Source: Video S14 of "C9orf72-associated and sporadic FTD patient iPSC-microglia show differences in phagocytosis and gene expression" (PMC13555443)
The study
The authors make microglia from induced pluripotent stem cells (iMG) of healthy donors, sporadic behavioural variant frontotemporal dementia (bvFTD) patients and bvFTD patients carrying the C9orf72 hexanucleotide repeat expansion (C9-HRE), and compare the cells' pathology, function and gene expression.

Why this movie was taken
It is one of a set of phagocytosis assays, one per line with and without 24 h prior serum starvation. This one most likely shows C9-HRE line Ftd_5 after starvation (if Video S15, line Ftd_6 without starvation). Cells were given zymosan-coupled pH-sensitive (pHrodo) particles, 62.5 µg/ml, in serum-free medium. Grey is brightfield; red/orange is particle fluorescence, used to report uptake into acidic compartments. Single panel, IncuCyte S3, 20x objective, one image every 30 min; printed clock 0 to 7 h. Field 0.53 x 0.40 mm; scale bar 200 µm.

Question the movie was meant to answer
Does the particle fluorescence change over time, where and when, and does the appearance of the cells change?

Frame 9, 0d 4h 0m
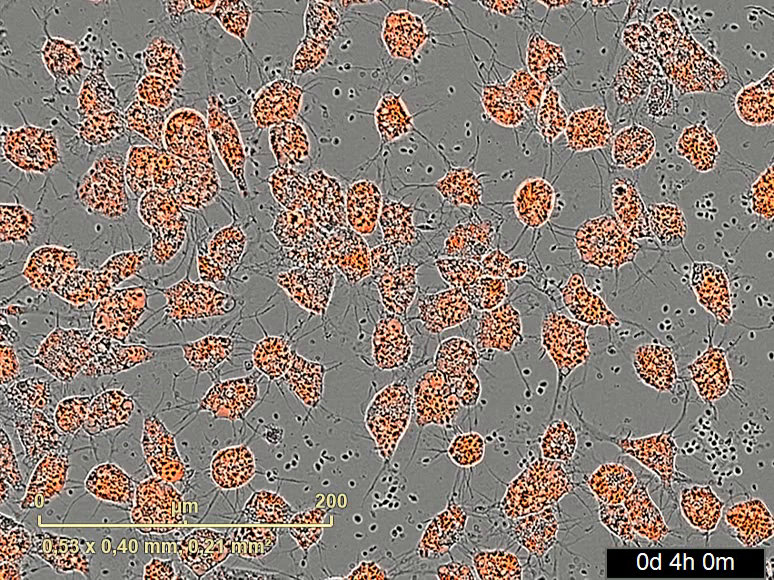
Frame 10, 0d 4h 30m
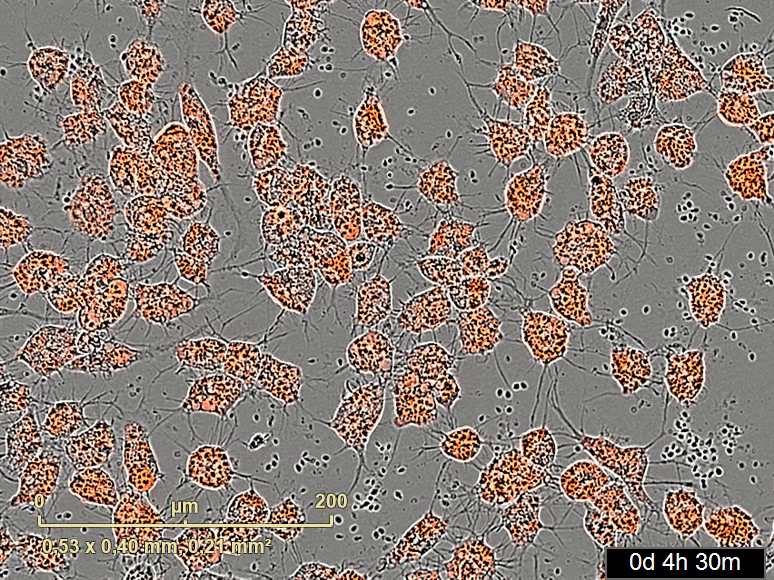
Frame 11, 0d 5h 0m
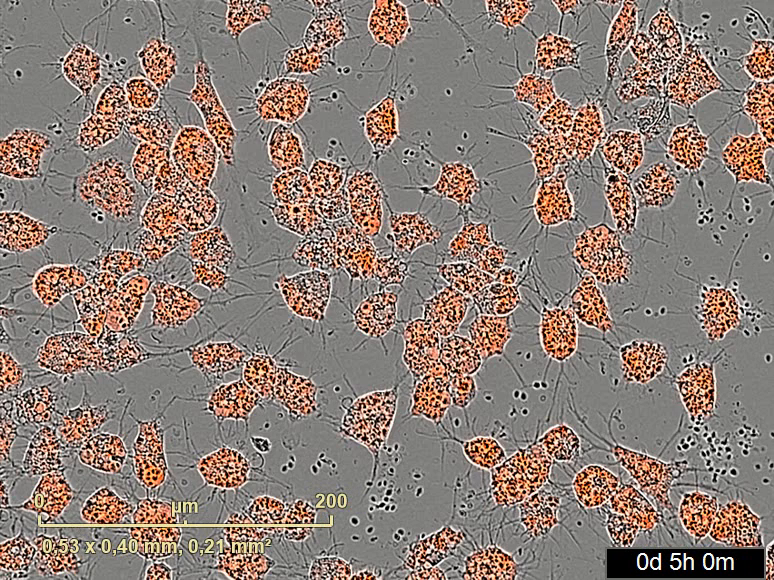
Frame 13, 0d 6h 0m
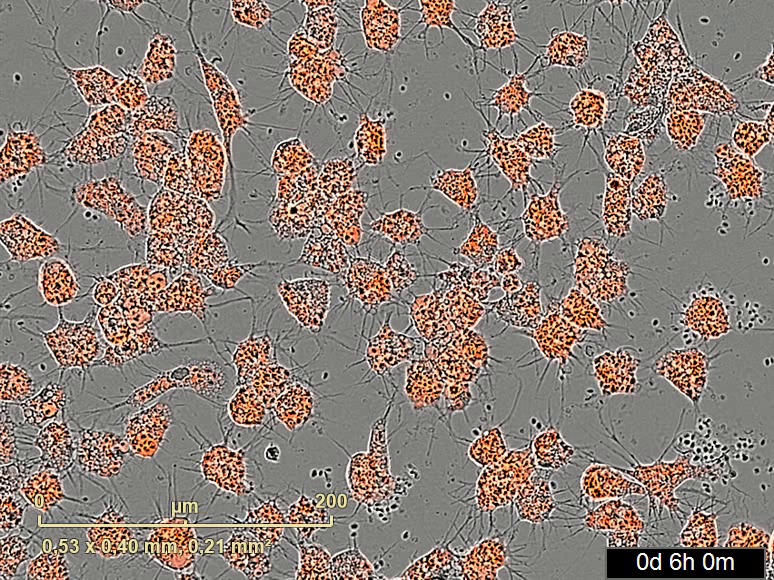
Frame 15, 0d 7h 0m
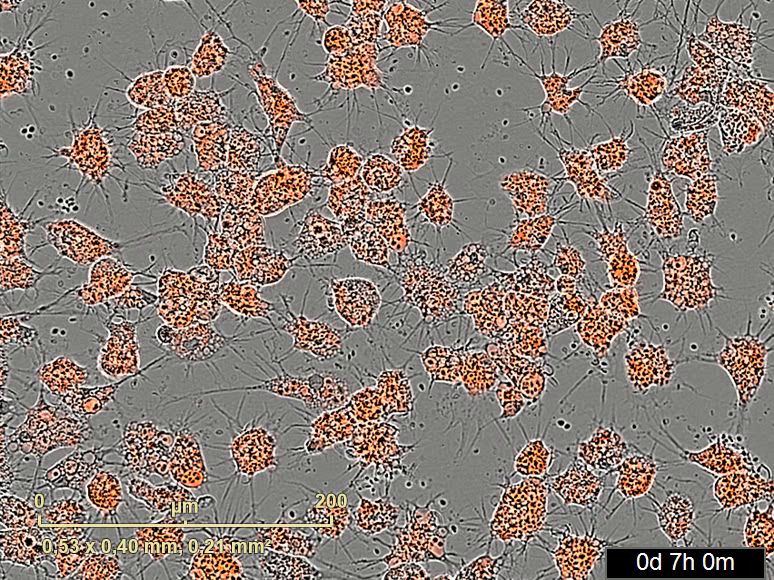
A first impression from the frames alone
A full microglial cell appears to hold dark zymosan at its margin for about 1.5 h before the particles disappear. Seen: from 4 h 30 min to 6 h a brightly loaded cell carries a ring of dark, non-fluorescent particles against its edge and short spines; by 6 h 30 min most are gone. The same population loaded many particles within the first hour. Inference: binding and engulfment may uncouple once a cell is full (membrane or receptor shortage, or a capacity limit), so the plateau may reflect satiety at the cell surface as well as poor access to food, which the notes favoured. Particles may also be replaced during this time, or sit beside the cell without receptor contact.

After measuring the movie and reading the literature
Loaded microglia keep uneaten zymosan at their edge
One well-fed microglial cell carries dark, uneaten yeast particles at its edge for one and a half to two hours, and similar cells appear in a sporadic-patient and a healthy-control movie, but images every 30 minutes cannot tell whether the cell is full or merely has a queue.

What cannot be tested comes first: with one image per 30 min and no outside-only stain, the time from contact to uptake cannot be measured in empty or full cells. Whether this cell is full therefore stays open.

What is seen is one cell. From 4 h 30 to 6 h, a brightly loaded microglial cell has 8-13 dark particles within 14 px of its edge. Hand-read positions suggest that part of the ring stays the same, most clearly from 5 h to 5 h 30, when all nine later positions match against at most six for a turned ring. Automatic matching did not beat its null in any of the four ring intervals, so persistence rests on unblinded hand reading, and no particle is shown to wait 1.5 h.

The reported ending fails in part. About ten particles are still countable at 6 h 30; one detector shows little change and another a fall from 13 to 5. A neighbouring clump clearly shrinks. At 7 h the field shifts about 52 px, taking the cell to or past the image edge.

An earlier event speaks against simple fullness. At 3 h 30 the same loaded cell had about ten clumped particles on one corner; at 4 h most were gone by eye, and a colourless granular patch lay inside that corner, red by 4 h 30. This is one event, uptake is inferred, and the detectors did not register a loss.

The population is mixed. Fractional clearance did not clearly slow late in the main movie or mmc4, but it slowed in mmc14; the other two counted movies reach the detector floor. Edge density rose relative to distant density late in the main movie and mmc14, which fits satiety or spine artefacts. Red area flattens while particles remain, so it does not settle the cause.

Similar loaded cells are seen in 2 of 5 other movies, a sporadic-patient and a healthy-control file by order, so the C9orf72 expansion is not needed for the picture. Three movies had too few particles left.

Figure 6 plots population area and intensity only; intensity climbs to 7 h. I found no mention of bound, uneaten particles. Full mouse macrophages leaving attached beads for over 30 min is published, as is reduced appetite after a meal. What is left is a sighting in human iPSC-derived microglia. Best guess: a queue, about 50%; satiety, about 25%.

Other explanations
1) Satiety at the surface: binding continues, engulfment stalls (about 25%). For: hand-read ring persistence; late rise of edge-to-far ratio in main and mmc14; slowing in mmc14; lower early fractional clearance in particle-rich movies (0.16, 0.40, 0.36 per h) than in mmc3 and mmc17 (0.83 each), as saturable uptake would give, although starvation, line and settling also differ. Against: the apparent bulk uptake by the same cell (1 event), no late slowing in main and mmc4. Required test not possible: contact-to-uptake time against load; at 30 min per frame even the first-hour baseline cannot be measured. 2) Particles trapped on spines or resting on the dish, without an engaged cup (about 15%). For: several lie off the body among fine processes. Against: at 5-5.5 h the set shifts about -15 px in x, free particles nearby about -3 to -8 px. 3) Taken in but not acidified, or out of focus (about 5%). Against: they lie outside the bright outline. 4) Mixture or other, about 5%. C9-HRE specificity is not supported: a similar picture is seen in one healthy-control file; no rate comparison was made.

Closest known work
Nearest: PMC9862770 (opened). J774.2 macrophages fed beads one by one keep similar engulfment times until the last few, then leave touching beads uneaten for more than 30 min anywhere on the surface. Same: full phagocyte with uneaten attached targets. Differs: mouse line, indigestible IgG/BSA beads, 5 s imaging, limit actually shown. PMC13111440 (opened): mouse macrophages lose over 90% of uptake on rechallenge after an antibody-opsonised meal ('hypophagia'). Differs: targets, receptors, rechallenge design. PMC1564038 (abstract only): two zymosan particles placed on one macrophage; timing alters the response. What is left as new: only the sight of lingering unopsonised zymosan at loaded human iPSC-derived microglia, cause untested.

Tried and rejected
A local-contrast cell mask covered 60-91% of the field and was dropped. Phase correlation often locked near zero, probably on the printed overlay, so drift came from mask overlap. Automatic ring matching was inconclusive, 0 of 4 ring intervals beyond the null; hand-read matching is used and marked as such. The earlier claim that food depletion causes the area plateau is withdrawn, as area flattens with particles left. Edge-to-far ratios in mmc3 and mmc17 are at the detector floor; late mmc4 bands were cut from the printed output. Other loaded cells in the main movie were not counted systematically. Four capacity or delay searches found no direct report in microglia (34 and 18 looked at by title and opening).

